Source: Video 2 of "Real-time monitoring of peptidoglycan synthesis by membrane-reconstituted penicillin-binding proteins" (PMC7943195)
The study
The authors put purified bacterial cell wall synthases into detergent, liposomes or supported lipid bilayers and follow their activity with fluorescent versions of the substrate lipid II. There are no cells here.

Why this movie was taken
It applies the FRET assay to a flat bilayer viewed by TIRF microscopy. E. coli PBP1B is in E. coli polar lipids (1 protein per 100,000 lipids) with lipid II-Atto550 (donor) and lipid II-Atto647n (acceptor); unlabelled lipid II (5 µM) is added. Top row: PBP1B with its activator LpoB. Bottom row: the same plus 1 mM ampicillin, which blocks peptide crosslinking (transpeptidase). The columns are unlabelled; left is probably donor, right acceptor. The acceptor is bleached with a laser in a region of about 10 × 10 µm; if donor and acceptor are close enough for FRET, losing the acceptor should unquench the donor. Colours are an intensity scale, yellow brightest. Scale bar 10 µm. The clock runs from 00:00 to 01:16, marked "s", probably minutes:seconds.

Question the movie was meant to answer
How do the donor and acceptor signals behave around the acceptor bleach, with and without ampicillin?

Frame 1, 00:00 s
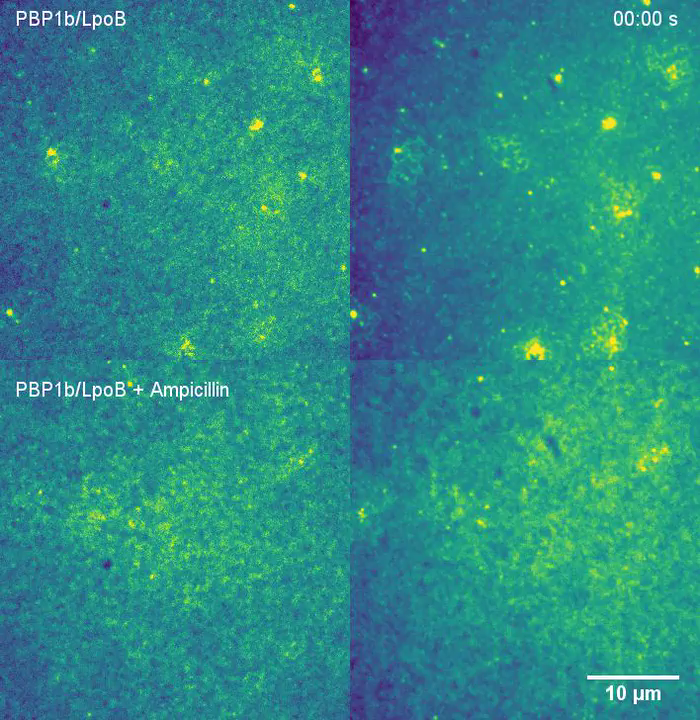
The system is a synthetic inner membrane: a fluid sheet of E. coli lipids carrying sparse PBP1B, which LpoB activates. PBP1B's glycosyltransferase domain joins lipid II into glycan chains, and its transpeptidase domain crosslinks the stem peptides of neighbouring chains. Unlabelled lipid II supplies extra building blocks, so donor- and acceptor-tagged subunits can end up in the same product. Ampicillin acylates the transpeptidase, so chains should still form but remain uncrosslinked. Bleaching the acceptor will test whether the two dyes lie within a few nanometres: if they do, the donor should brighten there.

Before any bleach, both dyes are spread across both membranes, with no cleared region in the acceptor channel. Without ampicillin, several compact clusters and lacy patches hold donor and acceptor together. They could be crosslinked peptidoglycan, but lipid aggregates or adhering vesicles would look similar, and co-localisation at this resolution does not prove FRET. With ampicillin, the signal is more finely mottled, with fewer compact clusters, though this is one field per condition. The broad brightness gradient probably reflects uneven illumination, so it should not be read as a gradient in synthesis. A single frame cannot show whether synthesis is still under way or whether the labelled molecules are mobile.

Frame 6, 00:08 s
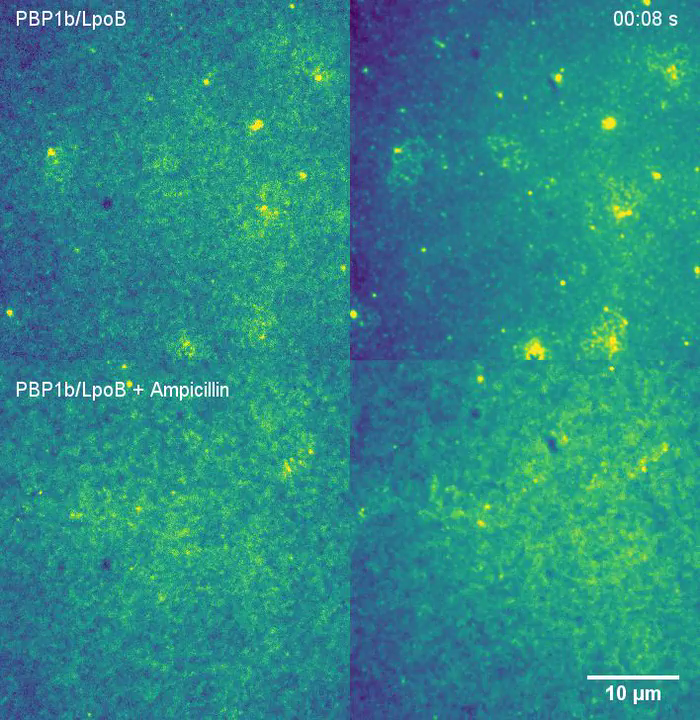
The two membranes differ in how many stable labelled assemblies they hold, and the acceptor has not yet been bleached in either. Without ampicillin, the compact clusters and lacy patches keep their positions and broad outlines for 8 s, as expected if crosslinks hold glycan chains in a network, though aggregates or vesicles stuck to the support would also stay put.

With ampicillin, the fine mottle changes within 2 s, while one bright group and a few single spots stay fixed. The mottle changes do not match between donor and acceptor, so they are probably mostly detector noise. Single lipid II molecules would probably diffuse fast enough to blur into an even background anyway, so these frames cannot show whether the label is mobile. The bright group looks compact in one frame and drawn out in another, but its main spots keep the same sites in both channels, so it is probably anchored material seen through that noise.

Neither channel shows sustained brightening or loss, so this is a baseline for FRET, with no visible net synthesis. The small dark spots recur at matching places in both membranes, so they are probably optical rather than bilayer holes.

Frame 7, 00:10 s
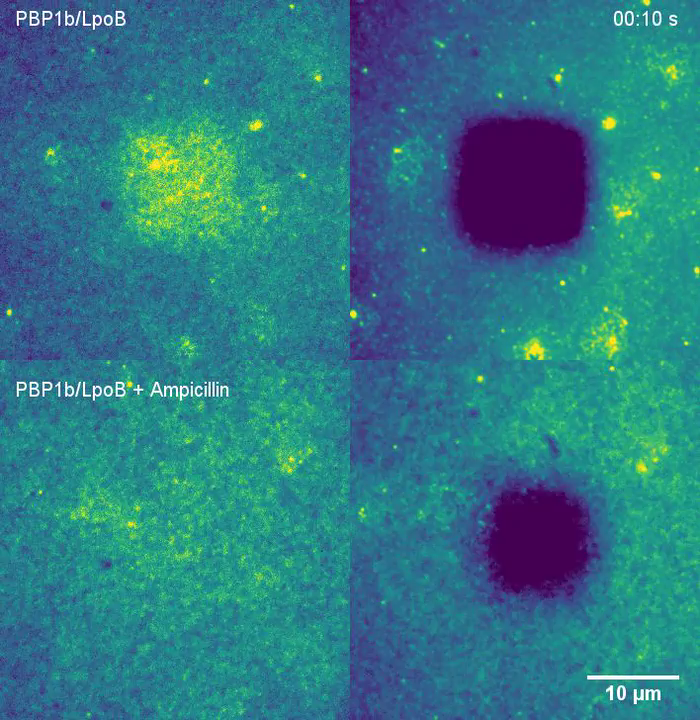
PBP1B has already brought donor and acceptor within FRET range, but only where its transpeptidase is free. Bleaching destroys the acceptor in a patch of each membrane. Without ampicillin, the donor brightens by about 40% across the matching square, as expected when it loses its energy-transfer partner. The donor outside the square dims by about 16% in the same frame, equally on all sides, so this is probably a change in illumination or display; against those surroundings the rise is about 65%. With ampicillin, the acceptor is also lost, yet the donor there does not rise, so few dyes were that close. Glycan chains should still form there, which suggests that crosslinking between peptides, not polymerisation alone, packs the dyes together.

The former lacy patch brightens by the same fraction as the membrane around it, about 38%. It holds more donor, as it did before the bleach, but its dyes are packed no more tightly, so close-packed product is widespread rather than confined to visible clusters.

The bleached area is sharp-edged without ampicillin but smaller, rounder and blurred with it. Faster exchange of uncrosslinked material across the border could explain this, as could a difference in bleaching. Recovery will help separate these.

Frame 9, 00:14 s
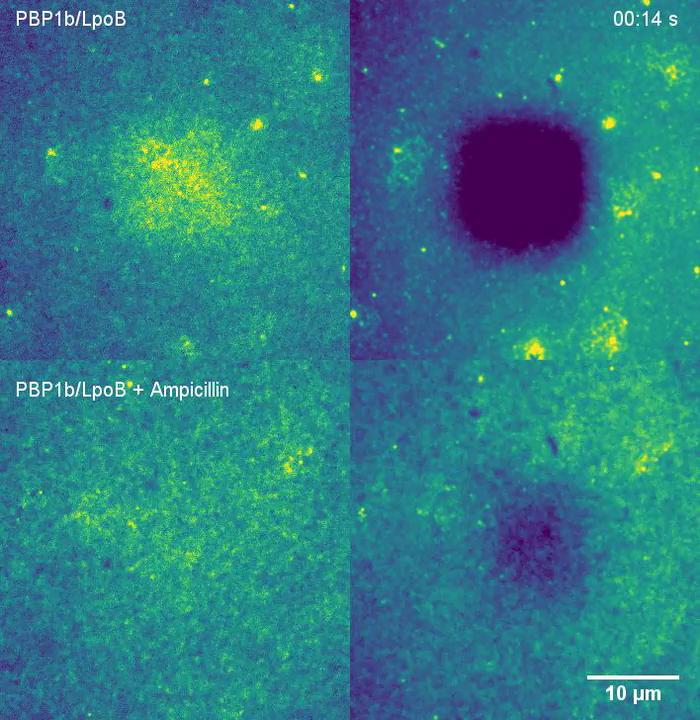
Without ampicillin, most crosslinked product moves far more slowly than the material in the transpeptidase-blocked membrane. Where ampicillin is present, the centre of the acceptor hole regains about an eighth of its signal within 2 s and a quarter by 4 s, as unbleached acceptor diffuses in. Crossing several micrometres in seconds implies roughly 1.5 to 2 µm²/s, within the usual 1 to 5 µm²/s for lipid-like probes in supported bilayers (PMC4704007), so much of the acceptor is probably unreacted lipid II or uncrosslinked chains held by few lipid anchors.

Without ampicillin, the acceptor hole stays dark and only its border softens, though deeper bleaching and display clipping could hide some recovery. The donor patch persists, with blurring edges and its brightest part still over the former lacy patch. Some product therefore exchanges at the rim, probably as small, mobile crosslinked pieces.

Refilling alone does not explain the missing donor rise with ampicillin, because its acceptor was still strongly depleted at 10 s.

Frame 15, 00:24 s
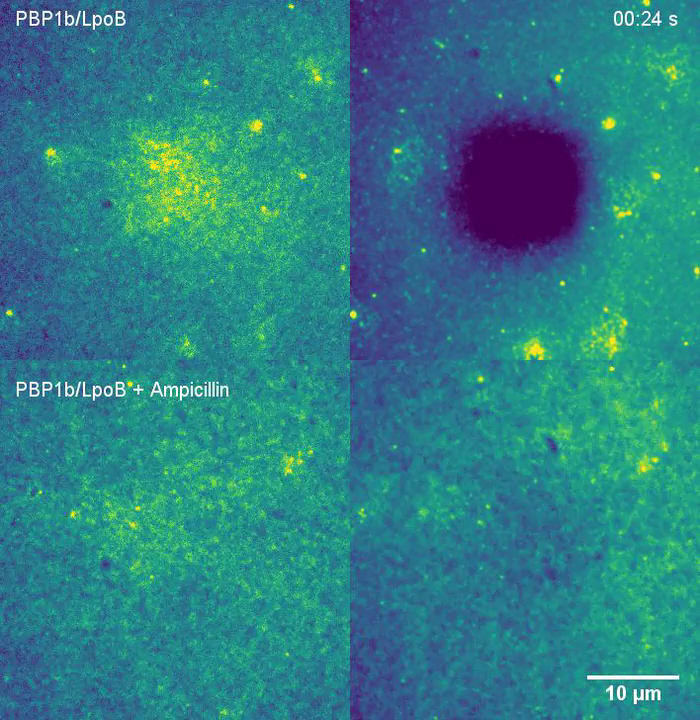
Blocking the transpeptidase leaves much of the acceptor-labelled material free to move. In the ampicillin membrane, unbleached molecules keep flowing in: the centre of the bleached area, relative to its surroundings, is back to about half its earlier brightness by 18 to 20 s and a little over 60% by 24 s, when only a shallow, blurred dip remains. Refilling is slowing but not finished, so a held-back fraction cannot yet be ruled out. The speed supports rapid exchange as a reason why the hole looked small and blurred at first. The donor still shows no patch matching the bleach.

Without ampicillin, the hole closes slowly from its rim: its corners round and its fully dark core narrows by about a micrometre in 10 s. Meanwhile the unquenched donor loses contrast, from about 54% to 44% above the distant membrane, falling at its inner edge while a zone a few micrometres outside gains slightly. Donors leaving with their bleached partners would explain both, although re-quenching by incoming acceptors could contribute. The donor pattern over the former lacy patch stays in place, so that site is probably stuck to the support, but its brightness falls no more slowly than the rest of the square.

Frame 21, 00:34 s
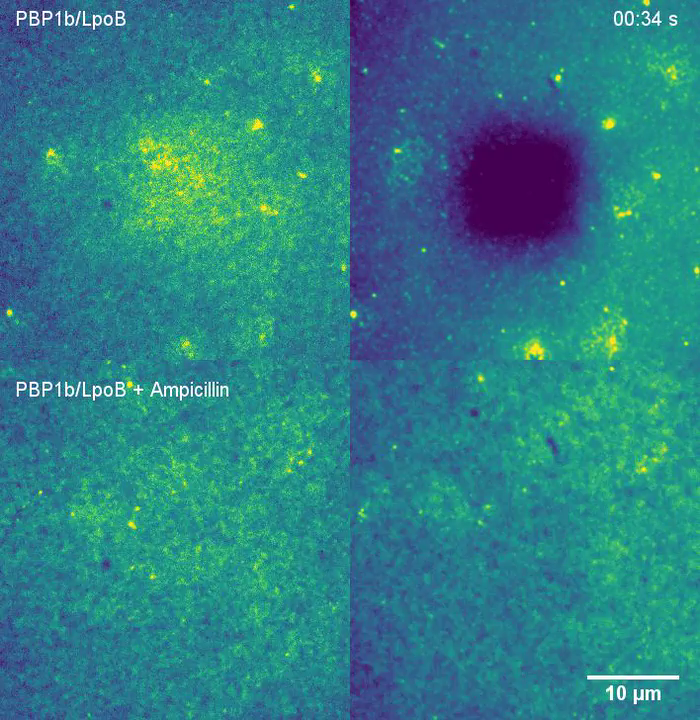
The crosslinked product keeps spreading slowly, as expected of many separate pieces drifting in the bilayer rather than one continuous, locked mesh, which should have kept a sharp edge. Without ampicillin, the dark core of the acceptor hole shrinks from about 11.5 to 10 µm across while its rim widens and its centre stays dark. Fixed spots elsewhere stay equally sharp, so the softening is not defocus. It suggests diffusion of roughly 0.2 µm²/s, about ten times slower than in the ampicillin membrane, though clipping at the dark end hides any faint recovery inside.

The unquenched donor mirrors this: its patch fades outward and drops from about 44% to 39% above the distant membrane, but remains bright where the acceptor is still missing, so FRET loss and acceptor loss stay matched. Donor photobleaching could add to the dimming. The former lacy patch remains brightest in proportion to its brightness before the bleach.

With ampicillin, the acceptor is still coming back: the centre of the old hole rises from about 60% to nearly 80% of its earlier brightness relative to its surroundings. No donor patch accompanies this, and a few spots stay put, probably stuck to the support.

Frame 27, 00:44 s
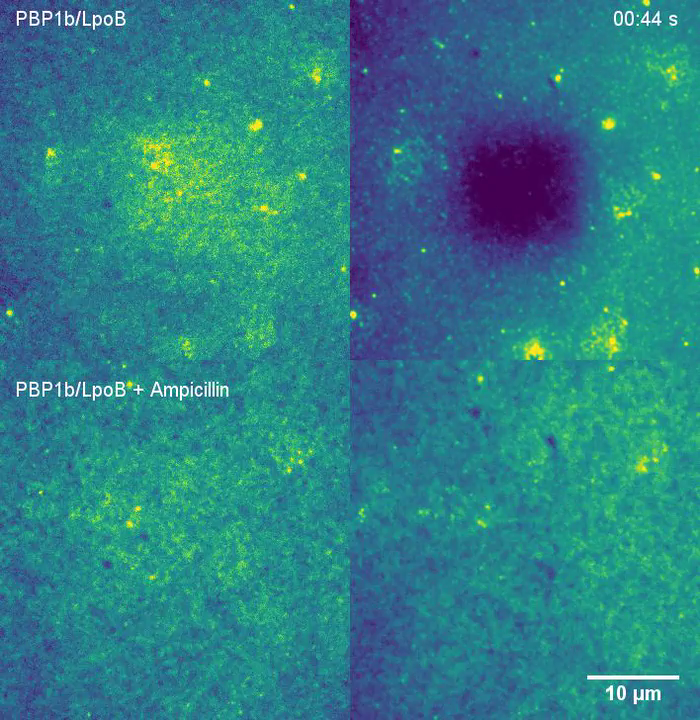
The crosslinked product continues its slow exchange, with no new phase beginning. Without ampicillin, the fully dark core of the acceptor hole contracts from about 10 to 8 µm across these 10 s, while its rim lightens further and becomes finely speckled. The speckle may be small pieces of labelled peptidoglycan drifting in, though none can be followed individually and noise could contribute. The centre still shows no visible acceptor more than 30 s after the bleach, by which time the centre of the ampicillin hole has regained about four fifths of its brightness.

The unquenched donor spreads a little more and its border is now hard to define, but it stays about a third above the distant membrane where acceptor is missing. The former lacy patch remains brightest and in place, and the compact clusters outside the bleach also keep their positions. This fits stationary sites, attached to the support or heavily crosslinked, within a slowly mobile majority.

With ampicillin, the acceptor gains only slightly more and the donor shows no lasting trend over the bleached area, so still no delayed unquenching appears.

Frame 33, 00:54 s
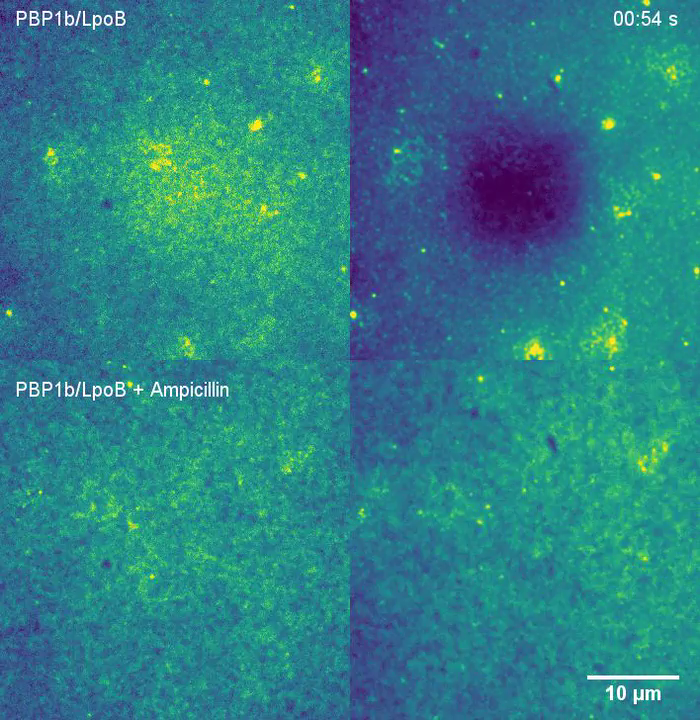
Acceptor-labelled product is reaching the interior of the bleached area where crosslinking is allowed. Without ampicillin, the darkest core of the hole shrinks from about 8 to 4.5 µm and turns grainy, with faint signal appearing well inside its former edge. A border several micrometres away that takes over 40 s to send material in fits diffusion of roughly 0.2 µm²/s, as expected of crosslinked pieces with several lipid anchors dragging through the bilayer.

Faint acceptor now marks the same fine sites the lacy patch showed before the bleach. Incoming product may be filling fixed sites, or a few acceptors that survived there may be rising above the display floor on a brightening background. The donor pattern there is also unchanged in place, so the site is stationary even if part of its content exchanges.

The unquenched donor loses a little more contrast, to about 29% above the distant membrane. Departing donors, re-quenching by arriving acceptors and donor photobleaching could all contribute.

With ampicillin, the acceptor edges up to about 86% of its earlier relative brightness and the donor does not rise. One bright group keeps its main spots in place in both channels, so it is probably anchored material.

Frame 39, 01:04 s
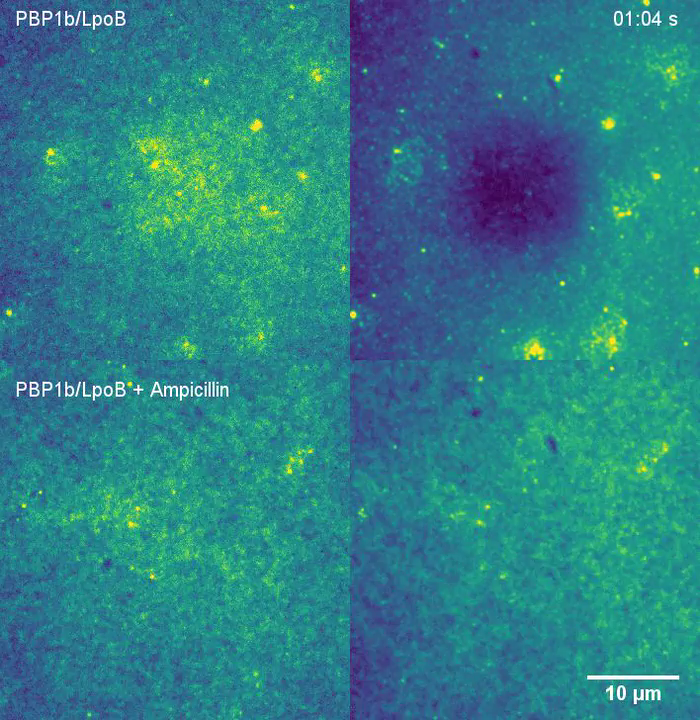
Crosslinked product keeps trickling into the bleached area. Without ampicillin, the last fully dark core of the acceptor hole nearly disappears and its centre reaches about 14% of its earlier relative brightness, while its outer limits barely move. Arriving acceptor therefore now shows mainly as shallow filling. More than 50 s after the bleach the hole is still deep, so most of this product exchanges slowly.

The unquenched donor still stands out over the same area, nearly as clearly as 10 s ago, about 28% above the distant membrane. Persistent donor where acceptor is missing continues to fit loss of FRET, with much of the unquenched product still nearby. Its slow decline matches slow exchange, with no sudden loss.

With ampicillin, the acceptor is close to evenly replenished, at about 90% of its earlier relative brightness, and no lasting donor rise follows. The bright group stays on the same sites; its frame-to-frame changes are not shared by the two channels, so they are more likely noise over anchored material than movement of the membrane.

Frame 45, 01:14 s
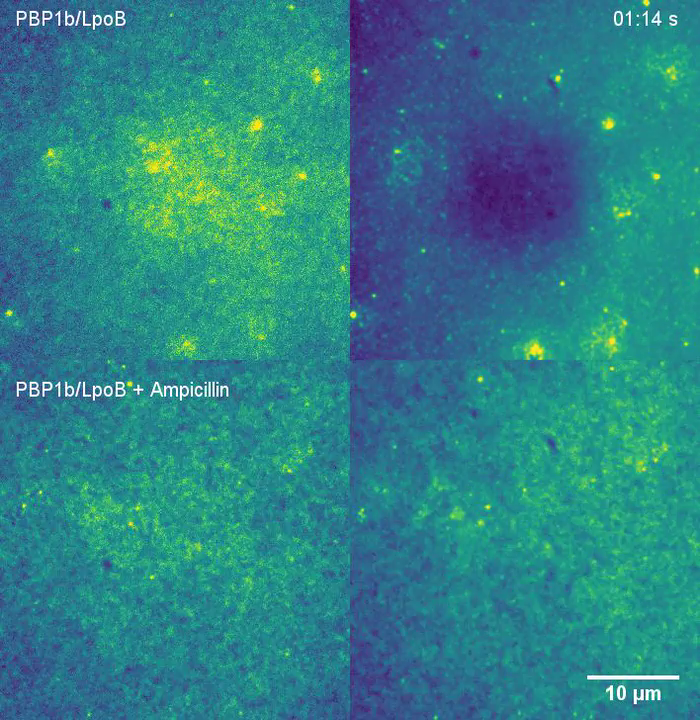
The crosslinked product continues its slow exchange, and the contrast between the two membranes holds more than a minute after the bleach. Without ampicillin, the centre of the acceptor hole rises from about 14% to 25% of its earlier relative brightness and becomes more even, while its outer limits barely move, so acceptor-labelled pieces are still filtering in. The hole remains deep, which is what diffusion of roughly 0.2 µm²/s across an area about 14 µm wide should leave after this time.

The unquenched donor still covers the acceptor-depleted area and is brightest over the former lacy patch. It looks stronger at 74 s, but the surrounding membrane lightens equally and the patch stays about 26% above it, so this is not evidence of further unquenching or new synthesis.

With ampicillin, the acceptor is nearly fully replenished relative to its surroundings, so few acceptors there are held in an immobile network, and the donor shows no matching patch. The lasting match between missing acceptor and bright donor, seen only where the transpeptidase is free, supports crosslinking as the main source of this FRET.

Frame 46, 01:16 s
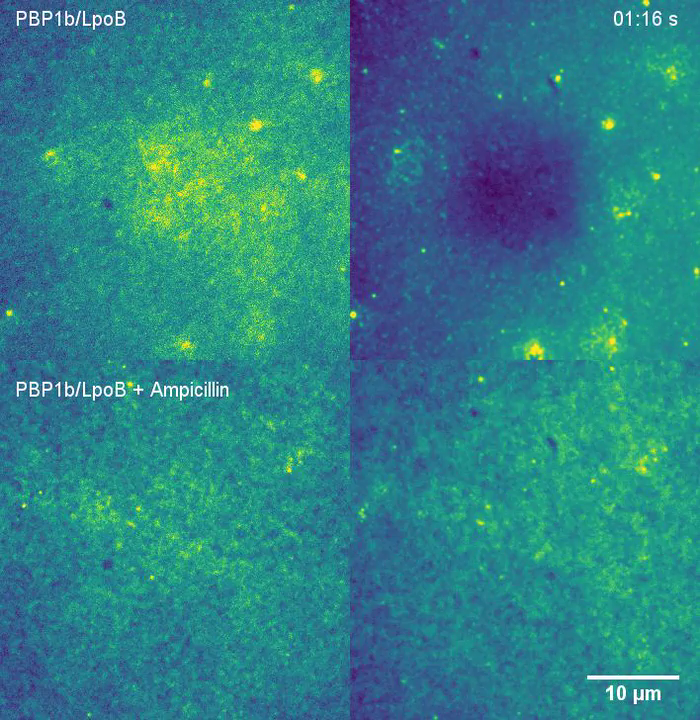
The movie ends with no new phase: slowly moving crosslinked product still leaves the bleached area depleted of acceptor, while uncrosslinked material stays freely mixed. Without ampicillin, the acceptor hole is as deep as 2 s ago and the donor is still about 25% above the distant membrane over it, brightest over the former lacy patch. The excess has fallen from about 65% just after the bleach, so the FRET lost there may be partly restored or the unquenched donors diluted by exchange, but much of the change persists after more than a minute. Fixed spots have stayed about as sharp as at the start while the hole's edge broadened by several micrometres, so that broadening is real exchange rather than a focus change.

With ampicillin, the mottle changes again but the bright group and nearby spots stay put. No hole or donor patch remains there. Transpeptidase activity therefore accounts best for both close dye packing and slow movement, although this is one field per condition, and the ampicillin membrane's glycan chains are not seen directly.

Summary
PBP1B, activated by LpoB in a flat E. coli lipid membrane, joins lipid II into glycan chains and crosslinks their peptides, while ampicillin blocks only the crosslinking. Donor- and acceptor-tagged subunits can share one product, so destroying the acceptor tests how closely they are packed. From 0 to 8 s the uninhibited membrane held fixed clusters and lacy patches; the ampicillin membrane held fewer, amid a mottle that is probably mostly noise. At 10 s the acceptor was bleached in both. The donor brightened over the matching square only where crosslinking was allowed, by about 40%, or 65% against its surroundings. With ampicillin, the centre of the bleached area regained half its relative brightness by 18 to 20 s, nearly 80% by 34 s and about 95% by 76 s, at roughly 1.5 to 2 µm²/s. Without it, the hole softened from its rim, its centre showed faint filling from about 50 s and only a quarter by 76 s, at roughly 0.2 µm²/s, while the donor excess fell slowly to about 25%. Crosslinking therefore probably packs subunits within a few nanometres and slows them about tenfold. The movie shows no net synthesis, so the products had probably formed earlier.

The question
Without ampicillin, acceptor loss at 10 s coincides with donor brightening in the same area, as unquenching predicts. The 10 and 14 s frames show this best, and the match lasts, fading, through 34, 64 and 76 s. With ampicillin, the acceptor falls to the display floor at 10 s and then refills, but no donor patch ever appears; at 10 s the donor there is, if anything, a few percent lower.

The movie answers the question clearly for these two fields. It only partly establishes that crosslinking is the cause. There is one field per condition, and the glycan chains presumed to form with ampicillin are not seen directly. The donor outside the uninhibited square also dims by about 16% at the bleach and recovers over tens of seconds, equally on all sides, probably from illumination or display, so the exact size of the rise is uncertain.

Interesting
1. The acceptor hole fills about ten times more slowly without ampicillin (14–76 s). The product may be many separate crosslinked pieces, each dragging several lipid anchors. I am confident of the difference, less so of this cause. Fixed spots stayed sharp, so focus does not explain it, but clipping hides the true bleach depth. Matched bleaches over several minutes, with product digested by muramidase (which cuts glycan chains), would test it.

2. One lacy patch inside the bleach stayed in place and was the brightest donor region, but it unquenched by the same fraction as the membrane around it and faded at about the same pace. Its acceptor pattern faintly reappeared at the same sites from about 45 s. It may be a fixed site whose product exchanges, or hold a few acceptors that survived the bleach. Moderate confidence that it is no more densely packed; aggregates or adhering vesicles remain possible. A lipid dye, labelled PBP1B and an unclipped acceptor scale would separate these.

3. With ampicillin, the acceptor moves like a single lipid and almost all of it exchanges. It could be unreacted lipid II, or glycan chains: polymerisation releases the carrier lipid of added subunits (PMC6053597), so an uncrosslinked chain may keep only one anchor. Low confidence in either. Comparing this recovery with a moenomycin-blocked membrane, where no chains form, would help.

